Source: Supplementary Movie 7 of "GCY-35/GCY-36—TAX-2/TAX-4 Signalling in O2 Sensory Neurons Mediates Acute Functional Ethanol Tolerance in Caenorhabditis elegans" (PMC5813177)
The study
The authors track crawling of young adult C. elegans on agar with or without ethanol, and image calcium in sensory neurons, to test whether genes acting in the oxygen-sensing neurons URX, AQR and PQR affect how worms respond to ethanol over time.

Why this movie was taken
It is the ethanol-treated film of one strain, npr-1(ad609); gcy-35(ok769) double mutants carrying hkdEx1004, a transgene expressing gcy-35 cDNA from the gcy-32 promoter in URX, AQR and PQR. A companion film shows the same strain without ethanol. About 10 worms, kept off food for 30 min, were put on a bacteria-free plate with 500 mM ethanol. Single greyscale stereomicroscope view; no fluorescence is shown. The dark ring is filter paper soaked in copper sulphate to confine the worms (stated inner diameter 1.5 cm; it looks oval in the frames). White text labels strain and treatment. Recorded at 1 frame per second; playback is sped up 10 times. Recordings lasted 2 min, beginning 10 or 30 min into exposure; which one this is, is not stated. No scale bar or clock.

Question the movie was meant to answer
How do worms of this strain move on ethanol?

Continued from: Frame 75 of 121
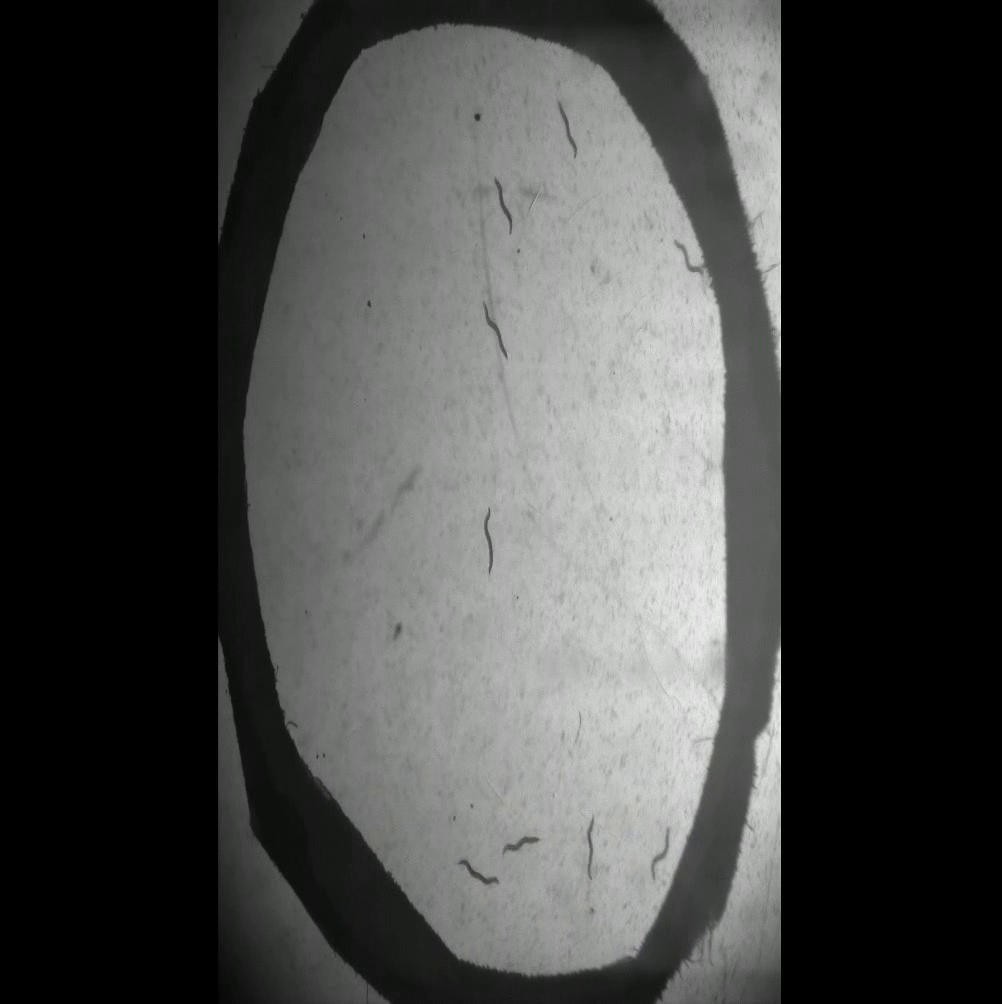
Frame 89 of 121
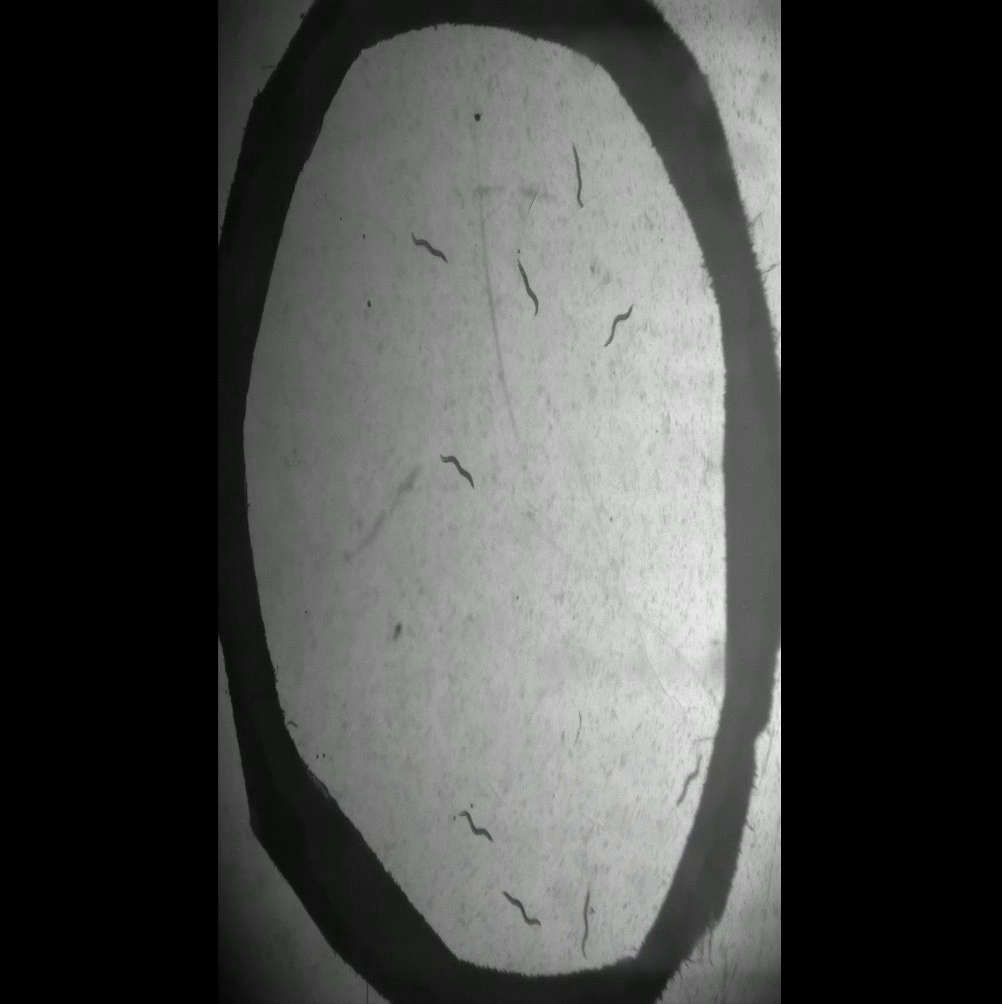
Worms still crawling on ethanol now spread out, and prolonged rim contact does not mean a permanent failure to turn. The upper-right worm, which had stayed beside the copper, folds its front inward over about 5 seconds, opens into a wave and travels about two body lengths from the rim. Delayed copper avoidance through ASH is possible, but after so long a stay the turn may be spontaneous. The lower-right worm stops backing and runs forward to the rim again, so its earlier withdrawal was not lasting avoidance.

The second worm from the top and the former pair leader pass in opposite directions without touching, and the leader's old partner does not catch up. Near the bottom, the crosswise worm folds into a V within a body length of a neighbour, then crawls away. Little aggregation drive is evident off food. Most worms make 0.09–0.17 mm/s, while the top one remains near 0.06, so all nine travel, unequally.

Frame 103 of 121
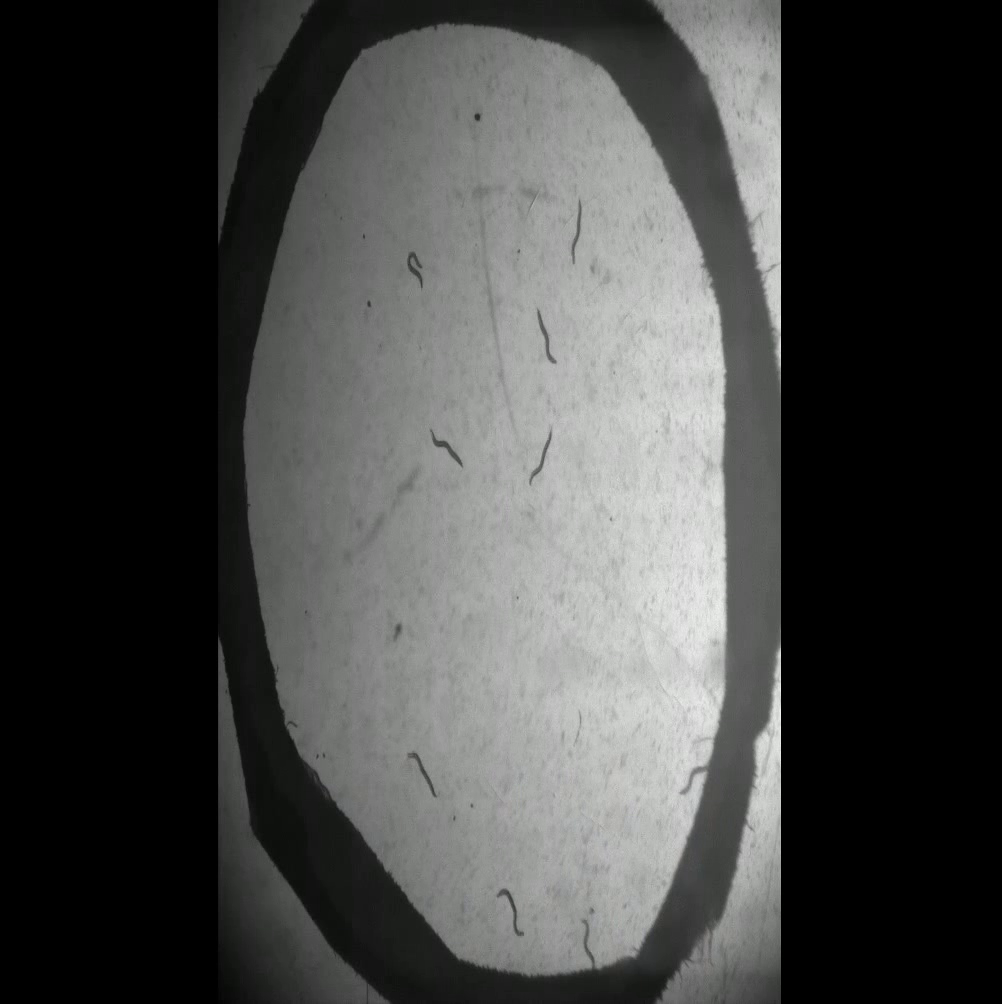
These ethanol-exposed worms keep switching between runs and reorientations, so command-level control still works. The upper-left worm runs at about 0.15 mm/s for 9 seconds, then backs up and curls into a tight loop within about 5 seconds. Reversal followed by an omega-like turn is the usual worm search manoeuvre, and with copper far away it is more likely spontaneous than avoidance. The central worm backs up briefly, then creeps forward. Near the bottom, the crosswise worm has left and runs up and away at about 0.13 mm/s; it is the neighbour it passed, the same worm that looped earlier, that backs up, folds into a W and reorients with little net travel.

The worm that left the upper-right rim averages about 0.23 mm/s after stretch correction, among the fastest speeds seen, so its long stay there was not lasting sedation. The top worm remains near 0.06 mm/s despite distance from the copper, making individual variation more likely than rim inhibition. At the lower-right rim a worm flexes its front but stays, and another lingers at the bottom rim, so copper does not reliably repel them. The worm at the lower-left paper edge pushes out a curved end again and lies along the paper, so it is very probably a worm beyond the nine in the open.

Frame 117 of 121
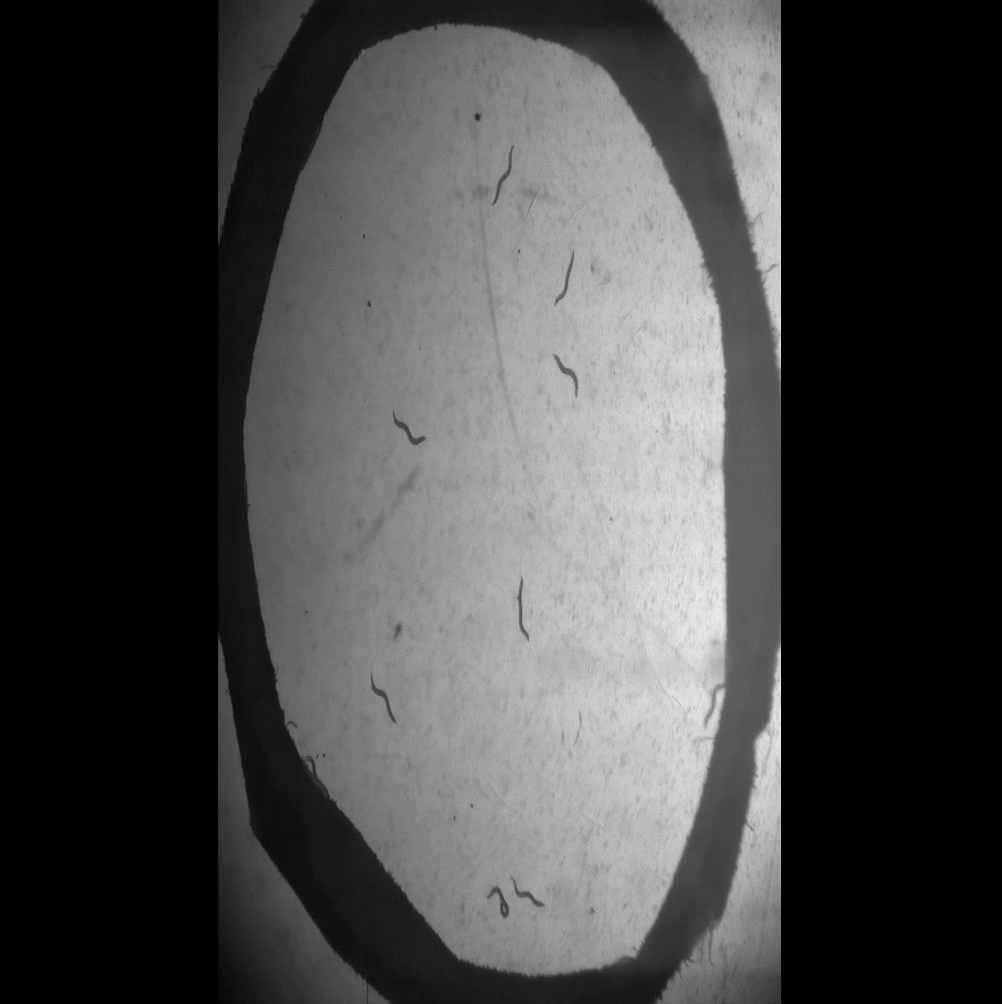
Command and turning circuits in these ethanol-exposed worms stay responsive: several animals complete a reorientation and convert it into travel. The upper-left worm opens from its tight loop within about 2 seconds and runs more than two body lengths on a new heading, about 0.22 mm/s after stretch correction, so its loop was a search turn rather than a collapse of motor control.

Near the bottom, one worm leaves the copper rim by folding and crawling inward. Its neighbour advances toward the rim, backs up and curls into a loop almost touching it, the third tight curl from this worm, so it may simply turn more than the others. Copper avoidance through ASH could fit both; in the second, which stops short of the paper, contact with the neighbour or a spontaneous turn is also possible. Closeness here is probably converging paths rather than aggregation.

The lower-right worm slides along the rim instead of withdrawing, and the slowest runner remains near 0.06 mm/s, so individual differences persist. The worm at the lower-left paper edge lifts its front off the paper and changes its bend, which confirms that it is alive and moving.

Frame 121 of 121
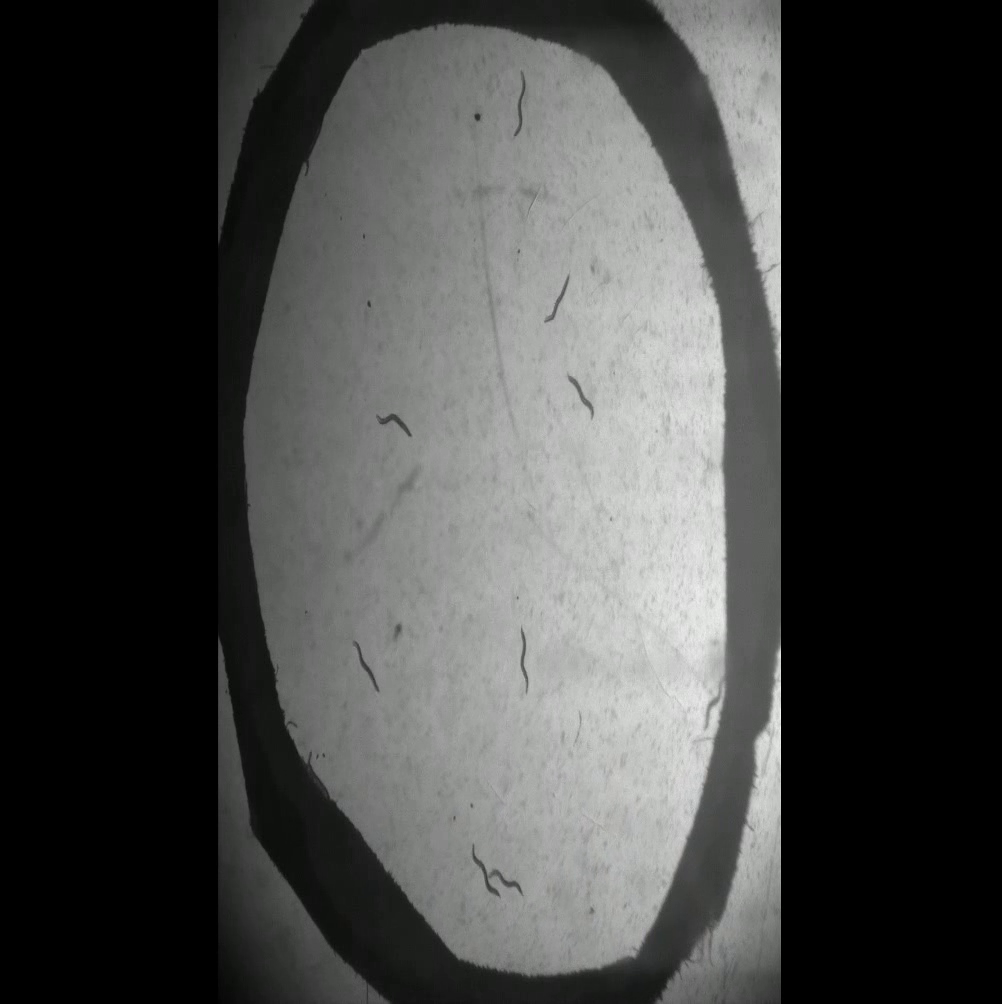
At the end of the film these ethanol-exposed worms still have working drive and turning circuits. The looped worm near the bottom opens within a second and crawls inward, completing a reversal and turn that probably, but not certainly, began as avoidance of the copper. Its neighbour keeps advancing until its front meets the turning worm's flank, and neither visibly reverses. Their converging paths explain this contact, so it adds little evidence for aggregation, although the film ends before they could separate.

Excluding the oversized first step, which is probably uneven timing, the top worm (the former pair leader) makes about 0.25 mm/s and the lower central one about 0.17, while the slowest stays near 0.07. The right-rim worm only flexes in place. The worm at the lower-left paper edge draws back and a tip reappears, and the one lying along the upper-left edge since the start pushes a tip out again, so about eleven worms are present and two rest against the copper paper rather than fleeing it.

This strain thus moves vigorously but unequally on ethanol. In the companion films, measured alike, untreated worms of this strain make about 0.2 mm/s and ethanol-treated worms without the transgene about 0.03, so restored GCY-35 probably helps them keep crawling.

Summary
Each worm crawls as ventral-cord motor neurons bend the body in alternating waves, while command and turning circuits choose between runs, reversals and sharp turns. The film opens 10 or 30 minutes into exposure to 500 mM ethanol, so it shows neither the drug's onset nor recovery. Times below assume one second per frame. From 11 to 14 s most worms propel themselves. At 23–36 s two worms meet the copper ring head-first, reverse, fold deeply and run away, while others also turn. At about 53–64 s a fast worm catches a slower one, travels beside it at about 0.1 mm/s for a few seconds and passes it; only then does the slower one reverse. From 75 to 103 s worms disperse, one leaves the rim after a stay of about 15 s, and another reverses and loops far from copper. By 117 s that worm has uncurled and run on, and by 121 s another completes a reversal and turn near the bottom rim. One worm stays slow throughout, and two lie along the paper edge.

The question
On ethanol this strain crawls actively but unevenly. Worms in the open mostly make about 0.09–0.25 mm/s after stretch correction, with one persistently near 0.06, and they still reverse, make deep turns and resume running. None visible throughout looks paralysed, though one spends long periods flexing at the rim. Frames 11–14 show propulsion, 23–42 reversals and turns, 89–121 continued travel and reorientation. Set against the companion films, measured over 6-second steps in the second half of each, the median here is about 0.10 mm/s, against 0.21 for the same strain untreated, so ethanol appears to slow it by about half. Double mutants without the transgene fall from about 0.22 to 0.03, so GCY-35 restored in URX, AQR and PQR probably helps keep worms moving. These are single films with exposure time unstated and the ring as the only ruler, so the large differences count and small ones do not. The movie cannot show whether the worms resisted ethanol or had recovered from it, nor that those neurons' activity changed.

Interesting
First, one worm stays near 0.06 mm/s while others reach 0.2, and the slowest overlaps the fastest treated worms lacking the transgene. An "Ex" transgene is usually extrachromosomal and lost from some cells, so uneven GCY-35 rescue could contribute, as could age or ethanol uptake. The difference is certain, its cause a guess. The transgene co-expresses GFP with gcy-35, so score GFP in URX, AQR and PQR of each tracked worm, or integrate the transgene.

Second, npr-1 single mutants on ethanol, which keep their own gcy-35, have a median near 0.05 mm/s in their film, slower than this rescued strain, although their fastest worms exceed 0.1. Overexpression from a multicopy transgene or a different exposure time could explain this. I trust the measurement but not its generality. Film the strains side by side at 10 and 30 minutes and compare single-copy rescue.

Third, copper repels inconsistently: two worms reverse on touching it, others linger, slide along it or lie against the paper. Untreated worms of this strain also gather at the rim, so ethanol blunting of ASH need not be the cause; patchy or spent copper is as likely. Compare rim stays with and without ethanol on fresh copper, and image ASH calcium.

